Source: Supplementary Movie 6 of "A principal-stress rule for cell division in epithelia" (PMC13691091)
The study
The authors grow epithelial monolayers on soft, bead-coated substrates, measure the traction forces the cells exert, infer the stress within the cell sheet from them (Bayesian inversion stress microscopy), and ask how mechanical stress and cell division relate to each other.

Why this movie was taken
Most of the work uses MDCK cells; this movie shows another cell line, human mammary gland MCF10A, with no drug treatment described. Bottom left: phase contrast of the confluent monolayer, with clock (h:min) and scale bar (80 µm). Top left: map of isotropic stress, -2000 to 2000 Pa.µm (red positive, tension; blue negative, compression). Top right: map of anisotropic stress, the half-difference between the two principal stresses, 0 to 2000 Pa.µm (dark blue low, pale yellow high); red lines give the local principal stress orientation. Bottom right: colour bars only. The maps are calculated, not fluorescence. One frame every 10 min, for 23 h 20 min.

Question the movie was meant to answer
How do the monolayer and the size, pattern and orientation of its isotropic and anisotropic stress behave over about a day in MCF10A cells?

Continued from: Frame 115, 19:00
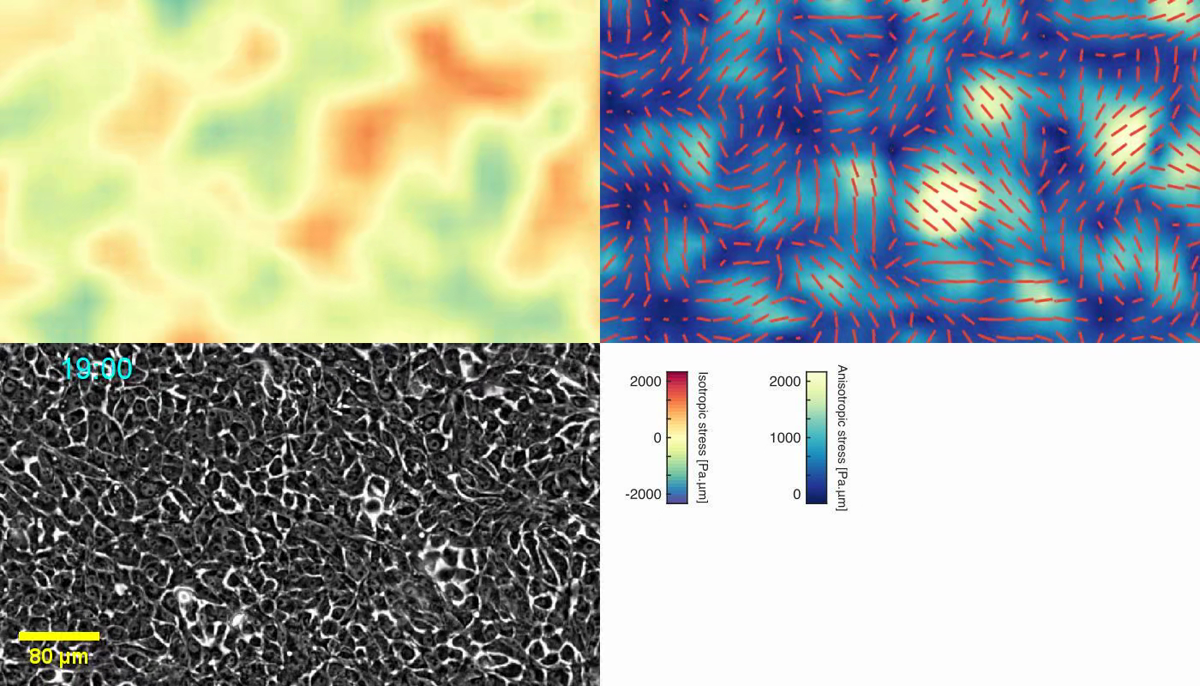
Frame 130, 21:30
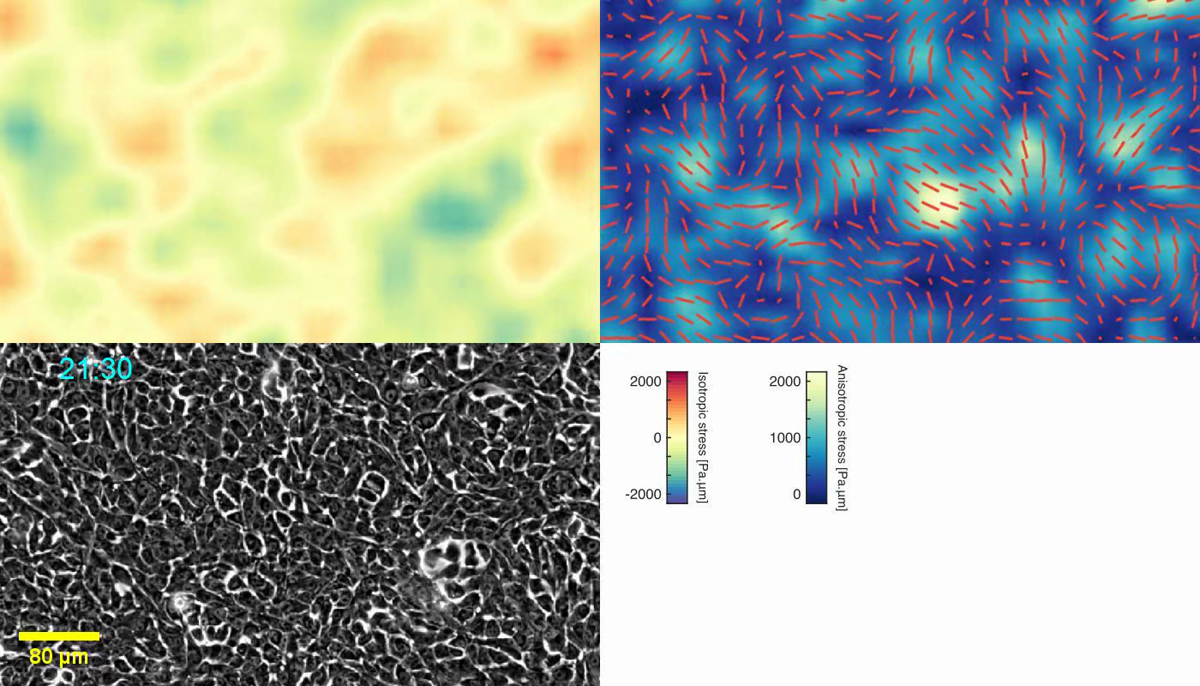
The sheet lets its oblique tension band decay while compression comes to centre on the thick-outlined cell cluster. The band still holds at 19:20 but weakens sharply by 19:50, leaving broad, weak tension and scattered foci. The rounded cell in the band appears to divide at 19:20, when a bright cleft separates two bodies, and another cell in the lower band splits at 20:00. Mitotic rounding could locally interrupt pulling between neighbours, but the whole band fades, so these divisions are unlikely to be the only cause. Several more cells divide elsewhere.

The right-hand compression deepens by 20:20, eases by 21:00, then deepens again by 21:30, now overlying the cluster, whose rounded cells have a bright common border and hazy surroundings. Squeezed cells may be bulging out of the plane there, or changing shape and pushing on neighbours; no extrusion is clear.

The strip's anisotropic domain dips at 19:50 and 20:40, yet re-forms in nearly the same place by 21:30 with a flatter axis. Directional pulling can therefore recover after the band's isotropic tension has largely gone. The right-hand oblique domain keeps its axis but weakens after 20:40. The haloed body is still single.

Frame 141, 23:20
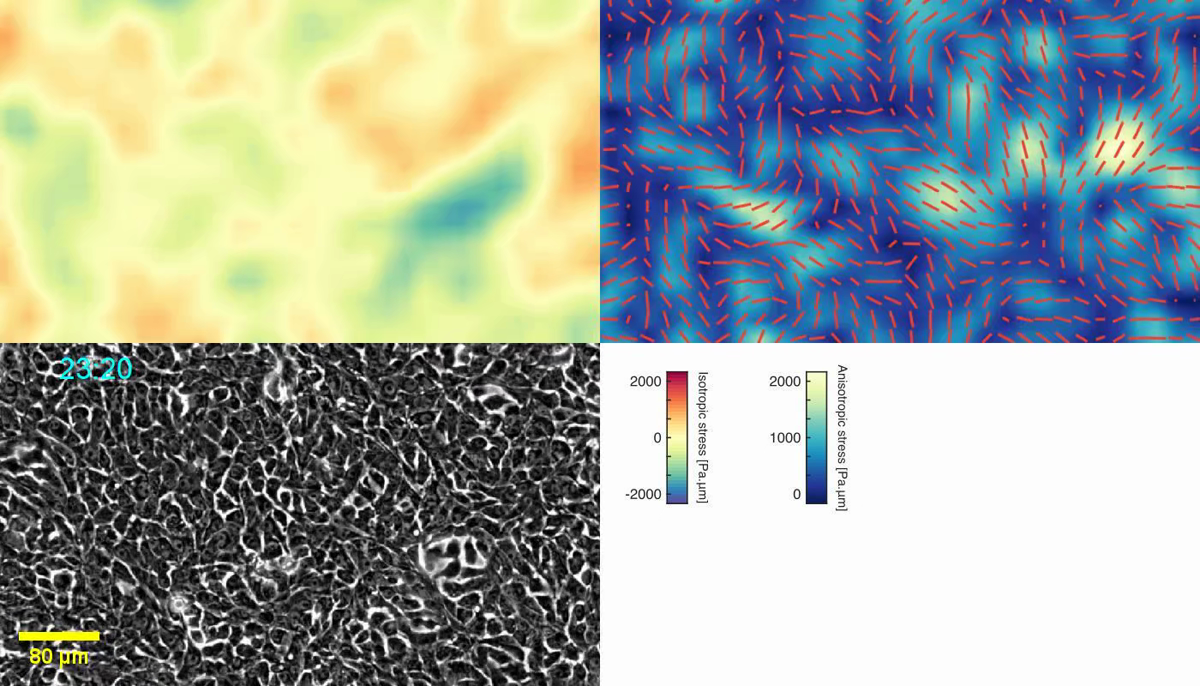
The sheet ends the day squeezing the thick-outlined group and its neighbours along one flank while pulling strongly just outside them. The right-hand compression weakens between 22:00 and 22:20, then deepens to about −1700 Pa.µm by 22:50–23:00 and stretches obliquely. Tension above it rings a near-neutral core until 22:40, then becomes a band parallel to the compression. Along this boundary an upright and a tilted anisotropic domain strengthen, the latter to near 2000 Pa.µm. With the weakened strip domain, their axes fan out around the squeezed group, perhaps because neighbours pull toward it. The cluster stays compactly rounded without clear extrusion, but a cell just beside it, in compressed surroundings, rounds by 22:40 and divides at 23:10, so squeezed cells can still complete mitosis.

From 22:20 an irregular, granular bright patch appears in the lower mid-sheet and persists, probably a dying or extruding cell. Isotropic stress there remains near neutral, so visible cell disturbance need not mark strong compression.

After a day the sheet is still confluent and its stress is still patchy: domains last minutes to hours and repeatedly re-form, with no single lasting orientation. But the cells now move only about a third as fast as at the start, roughly 2 against 6 µm per hour, and anisotropic stress averages about half its initial value.

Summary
In this MCF10A monolayer, stress inferred from substrate traction is carried by groups of cells and repeatedly redistributed. Actomyosin contraction, passed on through junctions and adhesions, is the likely source. At 00:00 tension islands of about 1600 Pa.µm sit beside compressed pockets. Oblique tension bands form and dissolve at 01:40–02:30, 06:40–07:20 and 13:40–19:50, the last breaking up and rebuilding. Compressed sites persist only slightly longer than tense ones on average, but a right-hand region recurs from about 04:00 and ends near −1600 Pa.µm over a thick-outlined cell cluster.

Slower trends run underneath. Mean anisotropic stress falls from about 1000 to 650 Pa.µm by 06:00 and 540 at the end; the spread of isotropic stress falls by about 30%, mostly early. Cell movement slows from roughly 6 to 2 µm per hour, so the sheet is settling into a more arrested state. Divisions continue throughout: at least 85 cells round up and split. Brighter borders suggest tighter or taller packing, but border spacing did not measurably shrink. No extrusion was followed to completion.

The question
This movie largely answers the question for one field. The sheet stays confluent and its stress stays patchy, in domains mostly 50–150 µm across. Away from the border, isotropic stress ranges from about −1900 (01:20, 04:10) to 2000 Pa.µm (08:30). Anisotropic stress averages more than the size of isotropic stress but need not coincide with it (07:30–07:50, 15:00). Its axes align locally, turn between domains and can persist for hours, yet show no single sheet-wide direction (compare 00:00, 13:40 and 23:20). Strong anisotropy (above 1500 Pa.µm) covers 16% of the field at 00:00 but only about 1–4% after 05:20. The MDCK and N/TERT1 movies of the same study also lose anisotropic stress, so the early decline is not peculiar to MCF10A.

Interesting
1. Cells divide under tension and compression alike: sites are close to the field average 20 minutes before the split, but isotropic stress there is about 140 Pa.µm lower 10–20 minutes after (70% of 85 sites, beyond random sites at the same times), and the fall is largely gone at 30–60 minutes. Rounding and daughter spreading may briefly reduce local tension. Confidence is moderate, since divisions were picked by eye in one field. Automated tracking with FUCCI and blocking mitotic rounding would test it.

2. Tension bands are usually pulled across rather than along their length (about 70% of band area, more where anisotropy is high). The MDCK movie shows the same, so this may be a general consequence of force balance, not an MCF10A structure. Individual domains can keep direction after tension fades (19:50–21:30), but over the whole sheet stress axes and isotropic pattern lose memory at the same pace. Confidence is high for the pattern, low for the cause. Live myosin imaging and brief ROCK inhibition would test it.

3. The thick-outlined cluster's site is tense until about 03:00 and compressed from about 04:00 to the end. The first bright cluster disperses after 01:10 to a hazy spot, and thick-outlined cells gather there again later, so this may be a recurring weak point or a forming mound. Confidence is moderate for the stress reversal, low for the structure. Confocal z-stacks with actin and E-cadherin would test it. The haloed body seen from 11:00 probably drifted in between 10:40 and 11:00, so it says little about local extrusion.

